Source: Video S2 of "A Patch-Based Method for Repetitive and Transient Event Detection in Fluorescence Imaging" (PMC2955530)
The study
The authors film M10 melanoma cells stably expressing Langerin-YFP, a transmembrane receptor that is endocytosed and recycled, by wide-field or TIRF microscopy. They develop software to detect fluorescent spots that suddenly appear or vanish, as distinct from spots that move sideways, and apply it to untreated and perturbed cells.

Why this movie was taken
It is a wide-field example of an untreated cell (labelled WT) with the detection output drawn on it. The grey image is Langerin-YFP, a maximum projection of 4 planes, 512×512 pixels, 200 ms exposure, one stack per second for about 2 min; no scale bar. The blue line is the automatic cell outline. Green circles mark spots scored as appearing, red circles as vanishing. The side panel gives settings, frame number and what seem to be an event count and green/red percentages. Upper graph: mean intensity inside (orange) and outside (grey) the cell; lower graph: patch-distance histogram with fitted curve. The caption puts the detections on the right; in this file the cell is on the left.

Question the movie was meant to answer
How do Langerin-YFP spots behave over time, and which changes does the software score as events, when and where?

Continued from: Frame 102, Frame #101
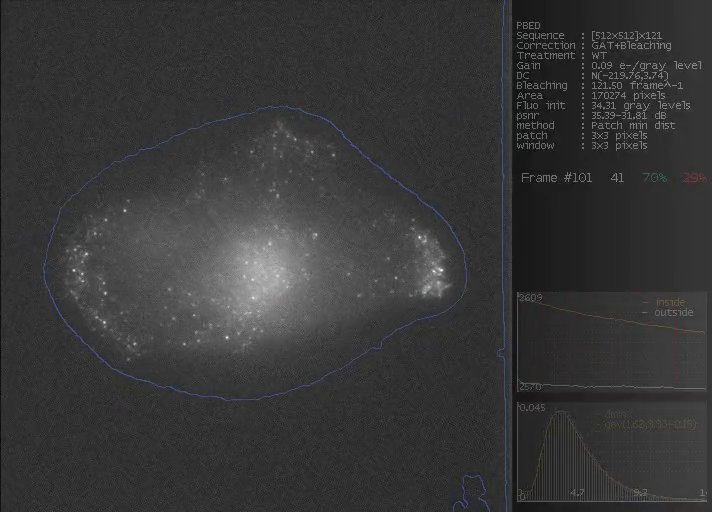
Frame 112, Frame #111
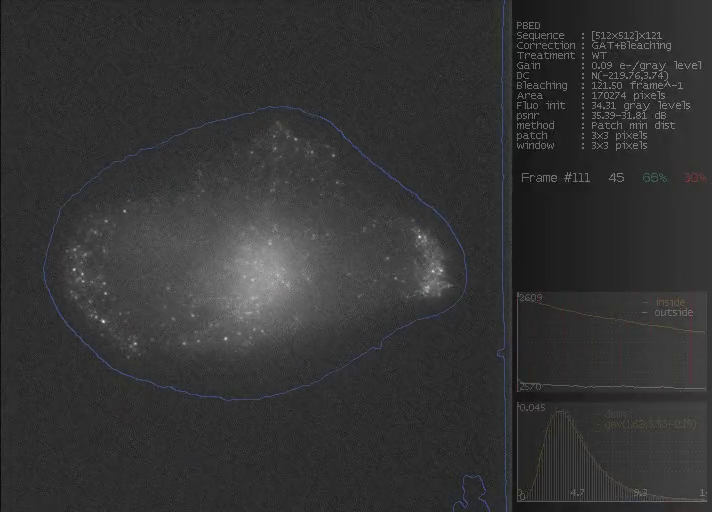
The cell's long-lived Langerin structure flanking the central glow breaks apart after about 72 seconds. It is compact and bright at Frame 105; at Frame 106 it becomes a cluster of weaker puncta, and from Frame 107 one of these moves steadily toward the narrow end while the remainder stays at the old site through Frame 111. Such a separation fits an endosome sending off a receptor-carrying vesicle, or two apposed carriers parting; it is not a simple fusion, and it is not scored.

The count rises from 41 to 45, with percentages matching one gain and three losses, for totals of 30 and 15. Two losses, at Frames 102 and 107, lie on the upper broad margin, where puncta shift or weaken but signal remains. The third, at Frame 110 between the upper edge and glow, concerns a punctum that had arrived only two or three seconds earlier and is gone at Frame 111. The Frame 109 gain falls on a lower broad-margin punctum that has stood there since Frame 15, so it is brightening or a small shift, not delivery. The Frame 98 newcomer leaves by Frame 103 unscored. Scored losses and real departures thus overlap only partly, and the peripheral crowds persist.

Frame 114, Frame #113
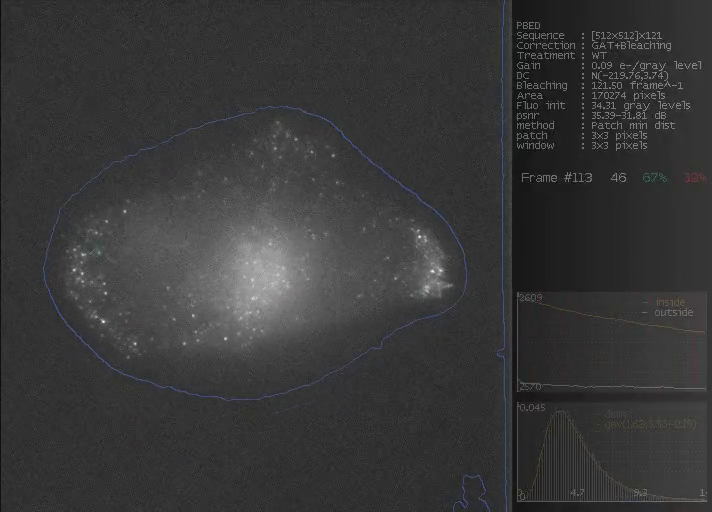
The cell gains one Langerin carrier among the puncta on the inner side of the upper broad margin, and no loss is scored. The count stays at 45 at Frame 112 and reaches 46 at Frame 113, with percentages matching 31 appearances and 15 vanishings. A small punctum is visible within the new mark, so a carrier arriving from deeper in the cell or an endosome concentrating receptor would fit. With close neighbours in that cluster and only one frame since onset, neither is favoured.

This single gain does not continue the recent lean toward losses, which was probably chance at such low event numbers. Puncta over the central glow and along the upper edge look crisper at Frame 113, but texture sharpens across the whole image with the video re-encoding, so this is not evidence of more receptor loading. The marginal crowds and the glow keep their layout, consistent with continued steady-state exchange.

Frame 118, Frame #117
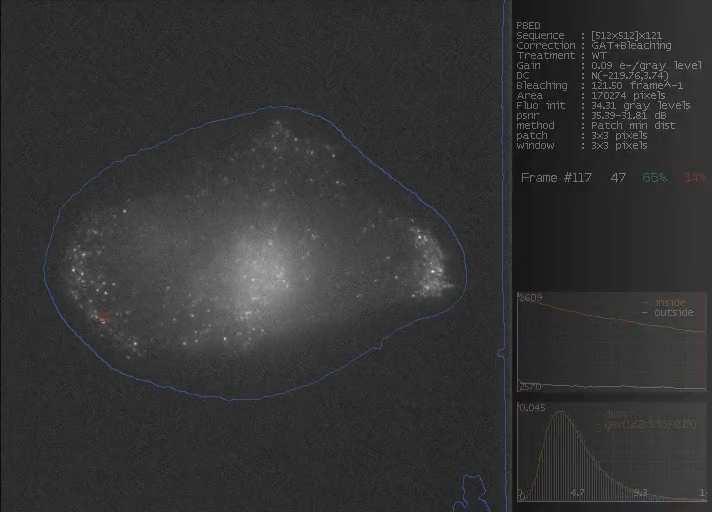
The cell now begins to lose one of its longest-standing Langerin structures, at the lower part of its broad margin, after about three seconds with no scored gain or loss. The count stays at 46 until the vanishing brings it to 47, with percentages matching 31 appearances and 16 vanishings.

The mark falls on or beside the punctum that first stood there at Frame 15 and was marked again as a gain at Frame 109. It has stayed in nearly the same place for about 100 seconds, which suits a stationary endosome or a firmly tethered carrier better than a vesicle docked for immediate fusion. Its signal falls by roughly 40 percent between Frames 115 and 117. Some signal remains inside the mark and no spread is resolved, so partial receptor release, a change in depth or the start of a move are all possible.

Puncta around the site and along the rest of the margin persist, so this single loss does not deplete the cluster. The narrow-end crowd and central glow keep their layout, consistent with continued steady-state recycling.

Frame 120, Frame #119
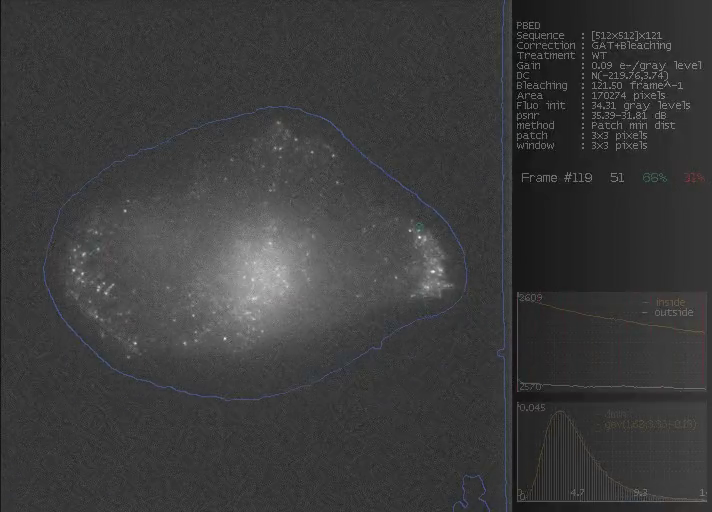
The cell sets several broad-margin carriers in motion as the recording ends. The punctum that had stood on its lower part for about 100 seconds is drawn into a short chain pointing inward at Frame 118 and is no longer distinct at Frame 119. Sudden departure of a carrier, caught at successive planes of a stack, fits this better than fusion in place, although release cannot be excluded.

The count rises from 47 to 50 at Frame 118 and to 51 at Frame 119, matching 35 appearances and still 16 vanishings. Two of the three broad-margin gains are marked side by side, next to puncta already visible at Frames 116 and 117; at Frame 119 a diagonal streak joins one of these to a neighbour. Movement between existing carriers would give this pattern, so the marks may not be new deliveries. The third lies at the site of the Frame 113 gain and may be the same carrier scored again. The last, at the upper tip of the narrow-end crowd, comes on the final frame and cannot be followed.

Appearances remain about twice as frequent as vanishings, but the unchanged overall layout gives no sign of net receptor accumulation.

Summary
This melanoma cell keeps Langerin in a polarised steady state. YFP-marked puncta crowd the narrow end and broad margin, others dot the upper edge, and a central glow probably marks the recycling compartment plus out-of-focus receptor. In other work, Langerin is endocytosed and returned to the surface under control of Rab11A, myosin Vb and Rab11-FIP2 (PMC3618057). Here, small carriers or endosomes rearranged throughout while this layout held.

Scored changes built up irregularly: 16 events by Frame 48, 28 by Frame 80, 41 by Frame 100 and 51 by Frame 119, matching 35 appearances and 16 vanishings. Silent spells (Frames 48–54, 56–62 and 86–91) alternated with runs, the densest at Frames 96–100. Many new puncta simply stayed: one on the lower broad margin lasted about 100 seconds, and one flanking the glow about 72 before it broke apart and a piece moved off. Others lasted two to four seconds. Mean cell intensity fell gradually, as bleaching would produce.

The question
The movie answers it partly. It shows what is scored: about one event every 2.3 seconds, in both peripheral crowds, the upper region and around the glow. Most clear gains are abrupt, the punctum showing one second after its mark (Frames 14–15, 98–99, 100–101). Clean abrupt losses are fewer (Frames 73–74, 78–79). Several marks report movement: the first-scored carrier hopped (Frames 36–39) and stepped inward (42–43), and another was scored three times (92, 94, 96). A carrier marked as lost at Frame 70 stayed until Frame 74, then apparently ran toward the glow at 75. Some real departures were missed (Frames 87 and 103). No receptor spread is resolved, so vanishing cannot be equated with fusion.

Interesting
Residence times run from about two seconds to over 100. I am confident of the persistence, not of identity. Rab11A or EEA1 co-imaging would test whether the stayers are endosomes, and nocodazole whether microtubules drive their sudden departures.

The narrow-end crowd narrows to a crescent, and its outer edge draws back by about two spot-widths, leaving a thin Langerin-bearing extension toward the tip. Slow retraction leaving a fibre is a guess; a membrane and actin label would test it.

Gains were twice as common as losses without visible accumulation, and about 73% of events were gains in another untreated cell of the study. Departures may be missed when carriers leave sideways. Scored events also doubled from the first minute to the second (17 to 34) while the bleaching-corrected image grew noisier, so detection may contribute. YFP itself is pH-sensitive, so opening of a fusion pore could also brighten a spot and be scored as a gain; Langerin-pHluorin in TIRF, already used in these cells (PMC5525284), would separate this from arrival.

